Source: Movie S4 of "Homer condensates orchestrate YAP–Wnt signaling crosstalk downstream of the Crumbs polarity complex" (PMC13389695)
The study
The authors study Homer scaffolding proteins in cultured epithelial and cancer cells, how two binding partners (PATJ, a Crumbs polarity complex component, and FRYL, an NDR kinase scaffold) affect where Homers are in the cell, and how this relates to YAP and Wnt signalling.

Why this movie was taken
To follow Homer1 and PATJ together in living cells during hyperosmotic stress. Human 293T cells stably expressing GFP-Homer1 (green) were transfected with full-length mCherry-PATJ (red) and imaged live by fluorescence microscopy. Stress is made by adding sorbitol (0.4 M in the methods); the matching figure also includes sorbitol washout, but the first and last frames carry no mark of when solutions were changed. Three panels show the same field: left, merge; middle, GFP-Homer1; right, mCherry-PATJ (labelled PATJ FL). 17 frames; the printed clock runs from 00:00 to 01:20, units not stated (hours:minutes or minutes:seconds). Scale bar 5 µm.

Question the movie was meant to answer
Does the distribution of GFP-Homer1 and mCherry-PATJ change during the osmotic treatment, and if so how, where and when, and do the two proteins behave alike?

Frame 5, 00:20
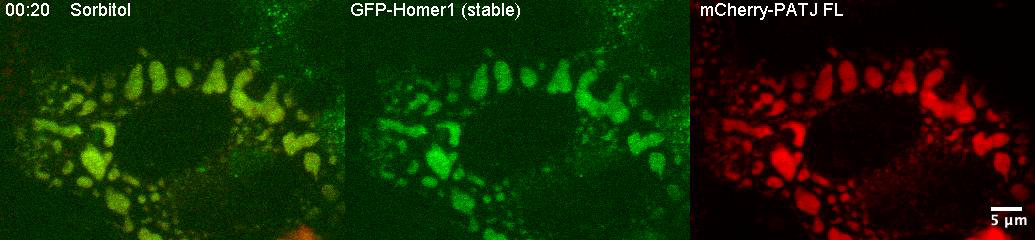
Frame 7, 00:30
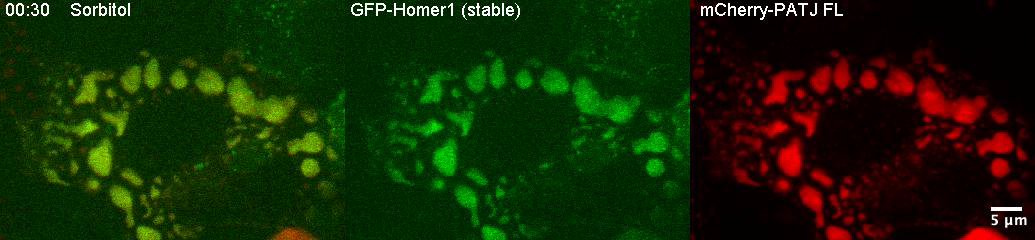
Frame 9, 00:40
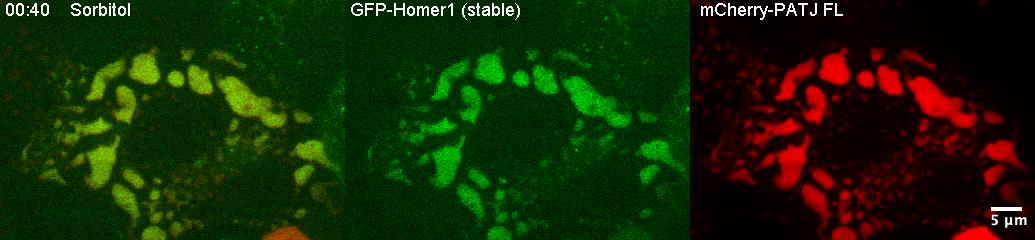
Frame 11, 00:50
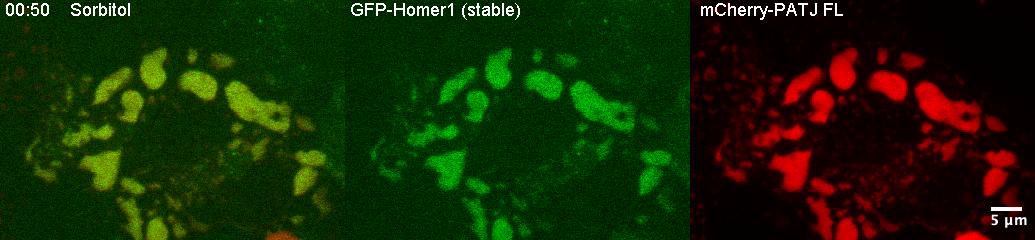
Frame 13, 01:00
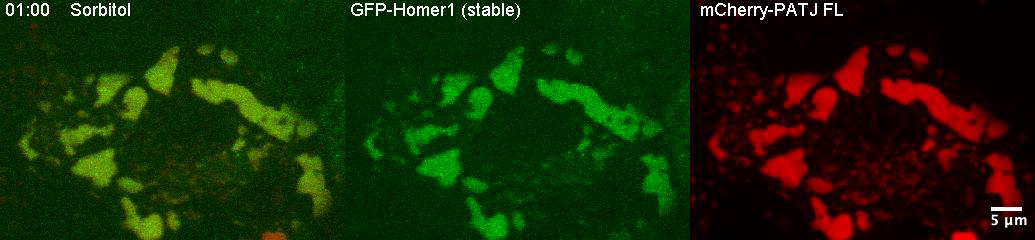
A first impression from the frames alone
Cross-sectional areas add on fusion, suggesting plate- or column-shaped condensates rather than spheres. Seen and measured in the notes: 6 + 14 µm² gave about 20 µm² by 00:50, two bodies of about 8 µm² gave 18 µm² by 00:35, and a total of 61 µm² gave a band of 58 µm² by 01:00. Established geometry: two spheres cut through their middles would merge to about 16.5 µm² in the first case and 12.7 µm² in the second, because volume rather than area adds. Inference: bodies may span a nearly fixed height, squeezed between lower and upper cell surfaces or organelle layers. Coarsening would then be quasi-two-dimensional, which could help explain slow rounding and angular outlines.

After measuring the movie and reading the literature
Merging bodies' areas add: one clean case
In one clean merge out of nine, the outline areas of two Homer1–PATJ bodies added up as flat plates would, but slow rounding and focus drift can give the same result, and the paper's side views do not show bodies of one fixed height.

The decisive test, height followed through a merge, cannot be run: every supplied movie is a single plane. The side views that do exist, in other cells, speak against one fixed height. What follows concerns one cell.

In stressed 293T cells GFP-Homer1 and mCherry-PATJ gather into large bodies around the nucleus that merge over an hour. The first reader saw outline areas add on merging, where spheres should lose area, and proposed bodies of fixed height.

The areas are reproducible, but the pattern is narrower than claimed. Of 9 merges detected, 5 are additive within 5% and 4 gain 12–35%; of 4 compact products only one is additive. That one, frames 10 to 11, joins 14.5 and 5.7 into 20.5 µm² and then 19.5; spheres predict 16.8 and elongated bodies of revolution 17.5. It holds in both channels and lies about 2–2.6 SD from those predictions against non-merging bodies, but only 1–2 SD a frame later. The frame 7–8 merge depends on the reference: frame 7 is dim, and the ratio runs from about 0.78, the sphere value, to 1.13; the product later grows 25% with no large partner. The long band at frame 13 is unrelaxed and fits a sausage shape equally well.

Movie S3 supplies a contrast, one fusion. Two FRYL/Homer3 droplets of 2.76 and 2.32 µm² show 4.92 at first contact and about 3.8 after rounding, near the sphere value of 4.04. The display is saturated and one parent is notched, but it shows that the method can see sphere-like loss and that additivity is also the look of a merge before rounding. PATJ–Homer1 bodies keep angular outlines and are under 20% mobile in the authors' FRAP.

The paper's X/Z views at 22 min show an upright and a tilted large body, much shorter small ones, and stacked bodies; the two large ones do not reach both membranes (judged by eye). This fits 'not spheres', already visible in the outlines, but not a single fixed height. Those cells are earlier than the merges here, so late bodies are not excluded.

Seen: one clean additive merge, two compromised ones, and several merges that gain area. Untested: height and cause. I infer irregular, slowly relaxing bodies (about 65%), with focus or section drift next (20%) and fixed height at about 10–12%. Area accounting was not found in the source passages read or in searches, but irregular condensates are a known kind (PMC10191439). The finding is ordinary unless z-stacks through merges show otherwise.

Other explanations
1. Focus, threshold and section drift, or material arriving from other planes, as the main cause: about 20%. For: 4 of 9 merges gain 12–35%; a non-merging body grows 25%; frame 7 is dim; event A's ratio runs from about 0.78 to 1.13 with the reference frame and threshold. Against: event B agrees in both channels and three thresholds in frame 11.

2. Plates or columns of nearly fixed height: about 12%. For: event B (1 of 4 compact products) is additive; large lobed bodies at 1 h in fixed cells. Against: in the 22 min X/Z view small bodies are shorter than large ones and the 2 large bodies (one upright, one tilted) do not reach both membranes; cytoplasmic bodies are stacked in z in Fig. S11C. These are other, earlier cells, so late large bodies are not excluded.

3. Relaxed spheres cut at their equators: about 3%. For: event A measured against frame 5 matches it. Against: outlines are angular, 9 of 9 merges lie above its prediction, side views are not round.

General limit (established stereology): expected total area in a random section tracks volume fraction whatever the shape, so total area (198 to about 233 µm²) cannot diagnose height.

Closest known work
Nearest: PMC13389695 (source; passages and figures opened). Same condensates with side views. Left as new: area accounting of merges, clean in 1 event only.

PMC10191439 (opened at passages): stress granules in live cells have irregular, nonspherical base shapes, and analysis depends on equatorial imaging. Same shape and focal-plane issue; no merge areas in passages read.
PMC8514506 (opened at passages): fusion and rounding limited by shear relaxation; in vitro droplets, millisecond to second times.
PMC11324514 (opened at passages): PATJ drives ZO-1 condensates to elongate along the apical interface; membrane wetting, not fixed-height bodies.
PMC12262303 (opened at passages): hyperosmotic condensates docked to ER; nothing on fixed-height growth in passages read.
PMC9655878 (abstract only): osmotically regulated MxA condensates of varying size and shape.
Three searches on confined or quasi-two-dimensional coarsening gave nothing closer.

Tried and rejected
- Event A as evidence: rejected; its ratio spans about 0.78–1.13 with reference frame and threshold.
- Pooling all 9 merges as a mean: rejected; 4 gain area, so focus, growth and satellites dominate.
- Plateau brightness as a height gauge: roughly flat from about 6 to 40 µm² in frames 8–11, which I infer only shows bodies thicker than the section.
- Movie S2 as sphere control: display-saturated, droplets about 0.5–1 µm.
- Total area as evidence for plates: not diagnostic.
- Heights in Fig. 5J were judged by eye; no z scale is printed. z-stacks through a merge were not available, so the decisive test could not be run.

